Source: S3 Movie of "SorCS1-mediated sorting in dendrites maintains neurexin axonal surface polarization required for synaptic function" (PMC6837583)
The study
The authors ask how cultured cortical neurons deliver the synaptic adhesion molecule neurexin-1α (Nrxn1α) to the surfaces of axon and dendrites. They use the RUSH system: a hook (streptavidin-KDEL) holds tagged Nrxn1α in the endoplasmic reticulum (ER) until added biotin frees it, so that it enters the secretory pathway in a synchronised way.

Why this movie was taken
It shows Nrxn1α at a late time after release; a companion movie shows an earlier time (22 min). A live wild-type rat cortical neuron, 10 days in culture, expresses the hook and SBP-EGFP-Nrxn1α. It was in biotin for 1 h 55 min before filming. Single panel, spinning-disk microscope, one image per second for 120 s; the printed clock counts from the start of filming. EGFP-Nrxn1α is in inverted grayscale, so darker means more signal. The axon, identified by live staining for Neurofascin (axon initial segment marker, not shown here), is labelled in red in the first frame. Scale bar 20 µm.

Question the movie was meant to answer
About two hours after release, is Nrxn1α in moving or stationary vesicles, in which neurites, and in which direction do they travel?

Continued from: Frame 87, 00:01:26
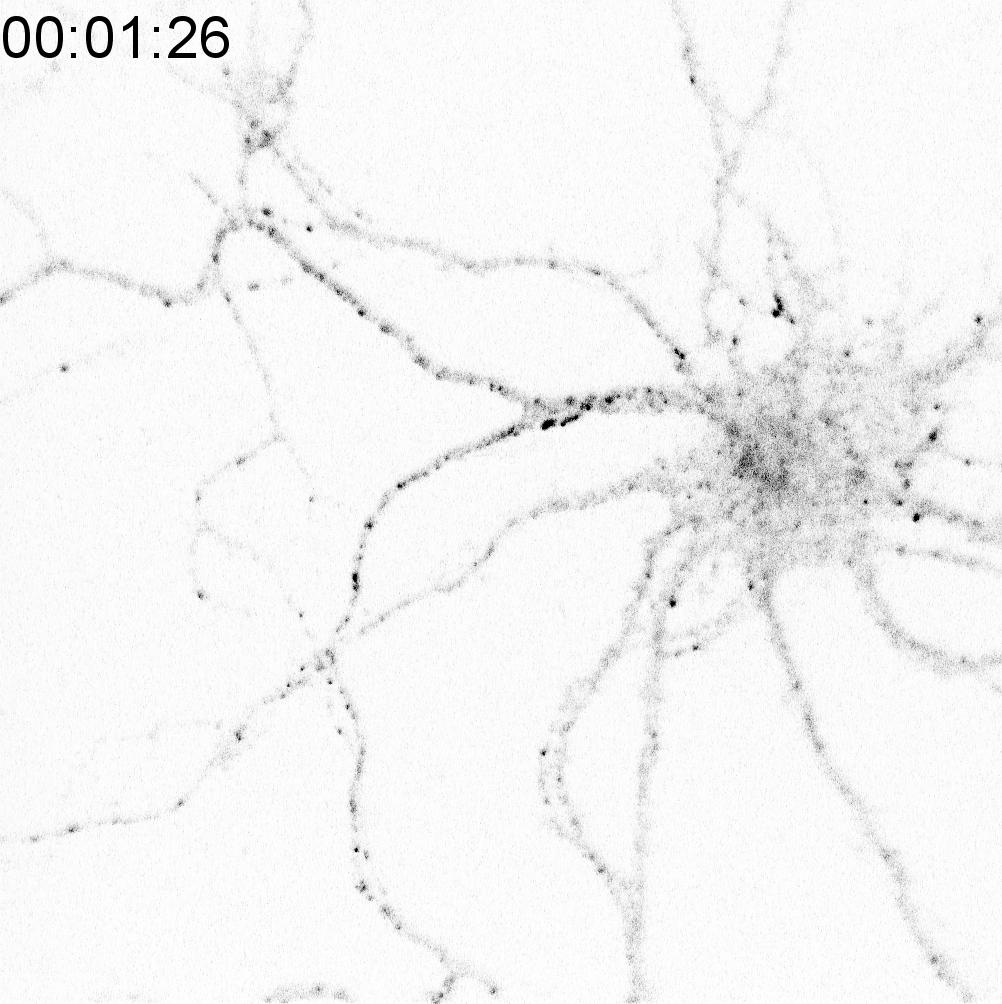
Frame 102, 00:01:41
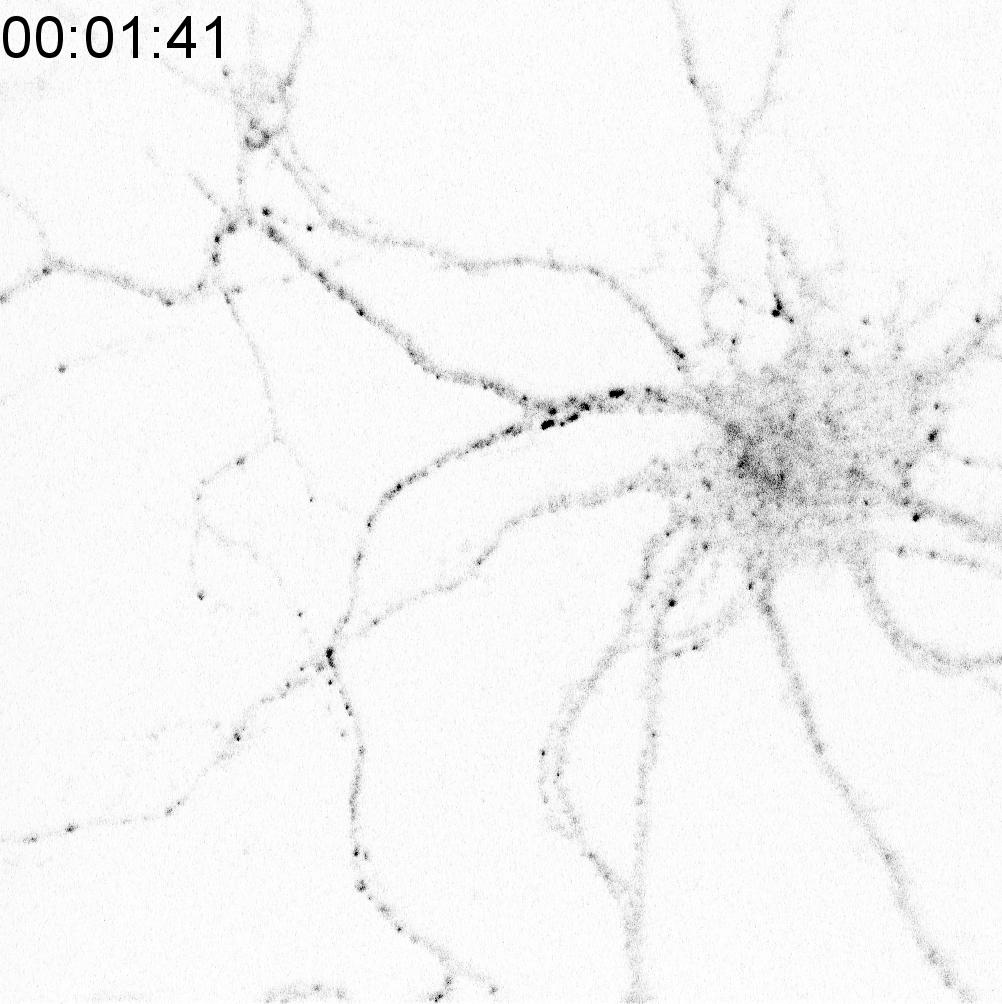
The axon receives another strong pulse of Nrxn1α, while cargo from earlier pulses keeps travelling outward. A bright, elongated carrier appears in the proximal shaft at 92 s, close to the soma, and moves steadily toward the fork, covering about 15 µm from 94 to 101 s at 2 µm/s by the printed bar. The soma is its likely source, but I cannot see its exit. Ahead of it, the carrier that entered from the soma passes the stationary punctum before the fork at about 92 s and continues toward the branches, so a docked organelle does not block the track.

In the lower branch, the intense carrier runs on for nearly 30 µm, averaging 1.9 µm/s with a brief pause at 90–93 s, and reaches the point where another neurite crosses. Such persistence fits kinesin working with little opposition, toward the more distal axon.

Return traffic remains weaker but real. The inbound punctum in the upper branch slows, gaining about 11 µm toward the soma, and the inbound punctum in the curved dendrite reaches the cell body by about 101 s, delivering dendritic cargo back to the soma. The bodies beside the fork and several bright dendritic puncta remain anchored.

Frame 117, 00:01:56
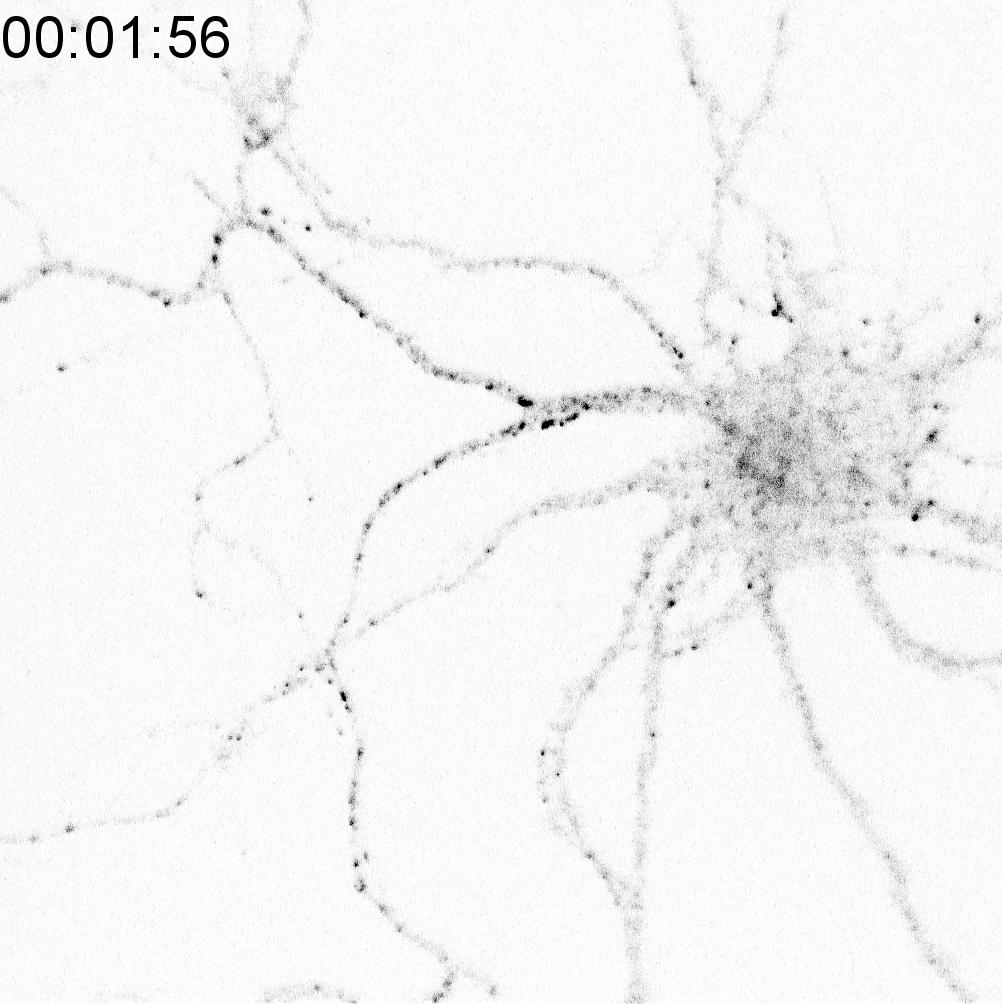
The axon carries the latest Nrxn1α pulse up to its first fork and begins to feed it into the upper branch. The intense carrier advances at about 3 µm/s by the printed bar until 106 s, nearly stalls beside the anchored bodies until about 111 s, then runs on at a similar speed to the base of the upper branch, covering roughly 35 µm in all. Crowding or a brief motor tug-of-war could cause the stall. The earlier soma-derived carrier, just ahead, takes the other way. It reaches the mouth of the lower branch by about 108 s, pauses there, and starts into it by 116 s, so both branches draw on the same shaft. The anchored bodies neither gain nor lose lastingly as cargo passes, and behave as a separate, probably endosomal pool.

Farther along the lower branch, the intense cargo passes the crossing neurite and slows, gaining about 17 µm at 1.1 µm/s, while fainter, faster puncta move ahead of it.

The shaft behind is sparse again, consistent with pulsed loading. The inbound punctum in the upper branch creeps on toward the soma by about 10 µm, so axonal transport is mainly, not exclusively, outward. Several bright dendritic puncta hold still.

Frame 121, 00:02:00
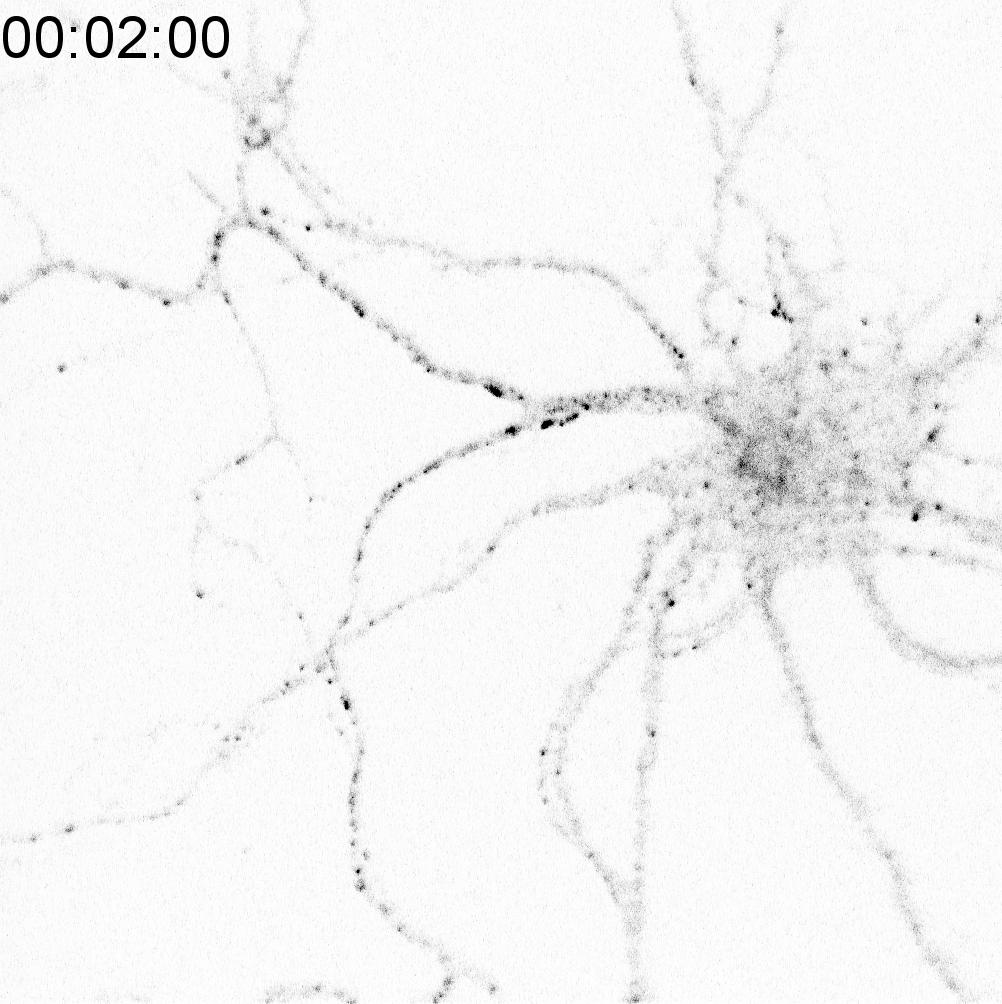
The axon commits the latest Nrxn1α carrier to its upper branch: the intense cargo leaves the fork and runs outward about 13 µm in four seconds by the printed bar. Its roughly even pace, just over 3 µm/s, suggests that kinesin pulls it with little opposition once past the anchored bodies. The carrier earlier followed from the soma moves instead into the start of the lower branch, where it joins puncta at the base. Farther out in that branch, the earlier cargo creeps about 2 µm and becomes more compact. The inbound punctum in the upper branch ends beside a stationary one.

The bodies beside the fork and several bright dendritic puncta stay put, and the somatic patch persists. About two hours after release, Nrxn1α therefore occupies both moving and stationary vesicles in axon and dendrites. Axonal traffic goes mostly outward, with sparse returns, whereas dendrites show runs both ways. EGFP alone cannot tell whether these carriers are newly secretory or endosomal.

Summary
Biotin freed Nrxn1α from the ER hook about two hours earlier. By the start of filming, this neuron already has Nrxn1α throughout the axon and in dendrites, and a dense somatic patch, probably Golgi, persists to 120 s. The axon still carries Nrxn1α in motor-driven carriers. Part of a cluster in the proximal shaft reaches the fork by 15 s and enters the lower branch, and another carrier enters the upper branch by 43 s. A recording gap, probably 10–20 s, falls between clock 55 and 56 s. Afterwards one carrier crosses from soma to shaft, passes the fork region and enters the lower branch by 120 s. An intense cargo already in that branch runs, pauses and reaches the crossing neurite by 101 s. A stronger carrier appears near the soma at 92 s, stalls at the fork at 106–111 s, and enters the upper branch. Clear runs proceed at roughly 1–3 µm/s by the printed bar. That bar makes the soma about 50 µm wide, against about 20 µm in two companion movies, and the fastest runs exceed the 1.8 µm/s of isolated KIF1A [PMC7939386], so true speeds are probably two- to threefold lower.

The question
Nrxn1α is in both moving and stationary vesicles, in axon and dendrites. The axon carries the most obvious traffic, mainly away from the soma: the outward motion signal exceeds the inward about tenfold in the shaft and roughly two- to sevenfold in the branches. Returns do occur: short ones in shaft and lower branch (0–9 s), and a long run in the upper branch (56–120 s). Dendrites are mixed, with outward runs (for example 17–28 s) and inward ones (0–27 s and about 66–101 s), without a consistent bias. Many dendritic puncta hold still from 0 to 120 s.

This is one neuron, crowding hides some carriers, and neurite identity beyond the labelled axon rests on shape. EGFP cannot separate secretory from endocytic carriers.

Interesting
1. Successive carriers take different branches: the soma-derived one goes lower, the stronger one behind it goes upper, and both pause at the fork. The fork may be a sorting point, or the choice may be random. The routes are fairly certain; regulation is a guess. Test: score many carriers per fork, with microtubule plus-end imaging.

2. The anchored body beside the fork separates into two from about 50 s, looks like a chain at 56 s, and stays put while carriers pass. It could be an endosomal or lysosomal station, or adjacent organelles. The persistence is certain, the identity is not. Test: co-image Rab5, Rab7, Rab11 and LAMP1, and label surface Nrxn1α to detect endocytosed protein.

3. A punctum travels some 60 µm (by the bar) inward along the otherwise outward-running upper branch. It could carry endocytosed Nrxn1α home, or be an export carrier that reversed. The run is clear; its cargo class is not. Test: label surface Nrxn1α before filming and ask whether inbound carriers are labelled, with and without dynein inhibition. Pulsed loading of the shaft is less certain: it is clear only for the carrier at 92–116 s, since the shaft's signal barely changed at 45–55 s.

